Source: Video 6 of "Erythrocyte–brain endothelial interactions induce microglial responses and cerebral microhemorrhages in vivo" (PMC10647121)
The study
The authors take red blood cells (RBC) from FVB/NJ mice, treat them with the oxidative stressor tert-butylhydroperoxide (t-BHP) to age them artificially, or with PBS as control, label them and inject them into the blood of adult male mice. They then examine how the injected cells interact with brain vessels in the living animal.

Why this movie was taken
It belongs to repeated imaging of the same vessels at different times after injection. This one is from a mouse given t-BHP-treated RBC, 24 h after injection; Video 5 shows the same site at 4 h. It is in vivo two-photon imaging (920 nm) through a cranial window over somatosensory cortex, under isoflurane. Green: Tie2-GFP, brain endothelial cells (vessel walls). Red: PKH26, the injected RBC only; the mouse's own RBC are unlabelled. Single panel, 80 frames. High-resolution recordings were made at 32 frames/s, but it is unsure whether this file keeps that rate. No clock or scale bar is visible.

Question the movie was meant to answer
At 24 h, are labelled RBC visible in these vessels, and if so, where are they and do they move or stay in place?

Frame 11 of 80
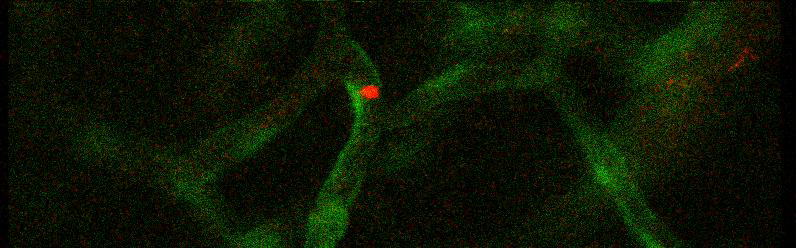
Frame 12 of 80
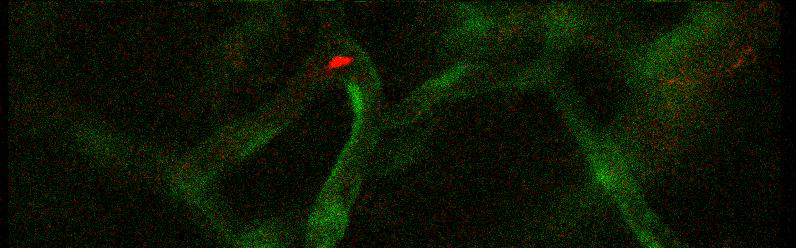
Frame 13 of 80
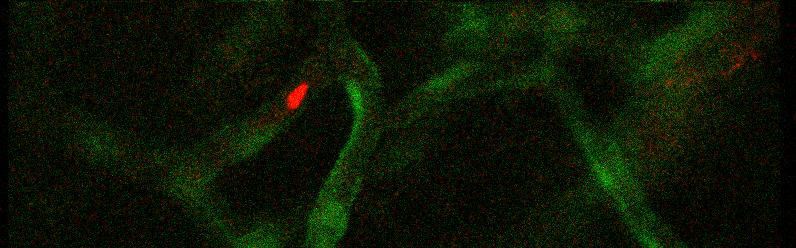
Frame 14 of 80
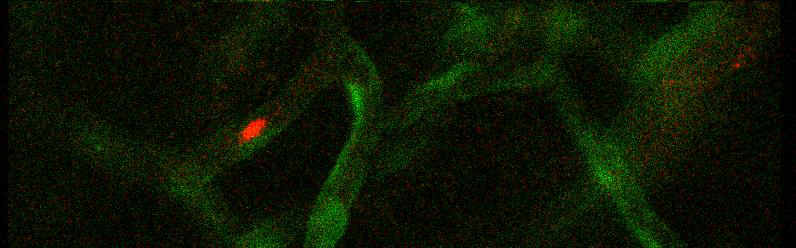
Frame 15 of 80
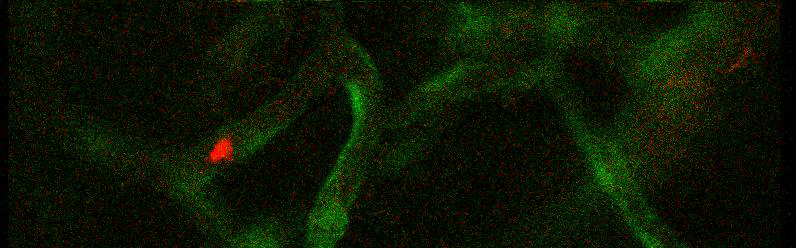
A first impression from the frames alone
The capillary mouth that held a lodged RBC at 4 h is empty at 24 h, and the wall there looks intact. Seen here: no PKH26 body stays at this mouth, its GFP-labelled wall is continuous, and a whole RBC passes close by in the central vessel. From my notes on the companion recording: one RBC filled this mouth throughout at 4 h, and cells in the left branch moved several times more slowly. Known: capillary stalls can clear by pressure-driven release, and emboli can be removed by fragmentation, phagocytosis or endothelial extravasation. Inference: the obstruction cleared within about 20 h without a visible gap in the GFP wall, but how it cleared is unseen. The small particles and fixed streak need not come from that cell.

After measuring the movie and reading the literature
Blocked brain capillary mouth is clear next day
A damaged red blood cell lodged at the mouth of one mouse brain capillary at 4 hours is gone at 24 hours, as the authors report; how it left was not filmed, though another labelled cell left the same spot into the branch during the 4 hour film.

What cannot be said comes first. The departure of the lodged cell was not filmed, flow in the right-hand branch at 24 h is not shown (no labelled cell travels along it), and wall integrity cannot be judged from one plane with a faint upper lip.

What is seen is narrower and solid. Registered GFP images show the same junction (correlation 0.76). At 4 h this one mouth is bright red in every frame (mean 152.7); at 24 h it matches its surround in all 80 (15.4 against 15.6). A cell slightly out of focus is unlikely, since blurred cells in a deeper vessel below the mouth are still easily detected. The one RBC that passes takes the left branch.

The first reader's 'one RBC throughout' at 4 h is wrong. At frame 16 a second body appears on the branch side, pauses to frame 21 and travels the right branch, so the mouth was not sealed then. The red at the mouth falls from about 63k to 45k, but the released body carries about 31k. The sums do not balance, so part of that cell was probably out of focus or arrived late; that it had been stalled there from the start is inference.

Release into the flow is the best guess for the remaining cell, on one such event and on a mouse study in which 75-80% of obstructed capillaries reopened within 24 h, microspheres mostly by extrusion into circulation (PMC5919759). Against it, the remaining cell does not move in the film. Endothelial uptake stays a real rival: a GFP patch matches the lodged cell, while 5 of 5 pauses by moving cells give little green change. But green also lies over cells that persist, and no red body remains beside the mouth.

Across three registered pairs, 7 of 10 hand-picked stall sites are empty at 24 h, 1 stays filled and 2 have a body 20-40 px away. All are t-BHP fields; no PBS movie was opened, so nothing here says the clearance is specific to treated cells.

The finding is the movie's own message. The legend says the stall in Video 5 is cleared at 24 h, and Results and Fig. 2 report that most stalls clear. The Discussion calls the mechanism unclear and describes intact-looking walls at egress sites. Fig. S2 could not be displayed. Only the frame-16 release seems undescribed, and the Video 5 legend partly covers it. Interest is low.

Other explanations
1. Endothelial uptake or extravasation (about 25%). For: a GFP patch of about 45-53 matches the lodged cell at 4 h, the mouth at 24 h reads 31; 5 of 5 pauses of moving cells give little green change (-2.7 to +3.8), against simple bleed-through; the paper reports RBC/GFP co-localisation and intact-looking walls at egress sites. Against: no residual red body beside the mouth at 24 h (brightest within 40 px only x1.7); green also lies over lodged cells that persist; wall geometry or autofluorescence not excluded.
2. Fragmentation or local breakdown (about 7%). For: a few small red particles pass at 24 h. Against: they cannot be linked to this cell; the 4 h released body carries more red than the mouth lost, so it is not simply a torn-off piece.
3. Different site or depth (about 3%). Against: registration and detectable blurred cells.
4. Lost label (<3%). Against: RBC bright at 24 h.

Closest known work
Nearest outside the source: PMC5919759 (opened at passages): natural and microsphere obstructions in mouse cortex, 75-80% recanalised within 24 h, mostly extrusion, about 2% angiophagy; differs in plug type. Left as new: only one oxidised-RBC release event at a mouth that keeps another cell.
PMC10647121 (source, opened: passages and Discussion): same clearance at the same site.
PMC7671188 (opened at passages): angiophagy of microspheres and fibrin clots in rat brain, perfusion restored over time.
PMC9204343 (opened at passages): neural activity promotes recanalisation.
PMC12421804 (opened at passages): review of micro-embolus clearing, cites the source.
PMC6135875, PMC8365766 (abstract openings only): brain endothelial erythrophagocytosis of oxidised RBC.

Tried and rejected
24 h cell through the right branch: the frame 17-22 body follows a deeper blurred vessel. GFP overlap predicting clearance: green lies over lodged cells at cleared and persistent sites. Two whole cells stacked in the mouth from frame 1: mouth loses 18k, released body 31k, so unproved. Faster left-branch flow caused by clearance: 1-2 cells per time, unverified frame interval, and group velocity in the paper is still reduced at 24 h. Wall continuity: untestable from one plane. A check returned no output; the test was rerun in faster form as a check.

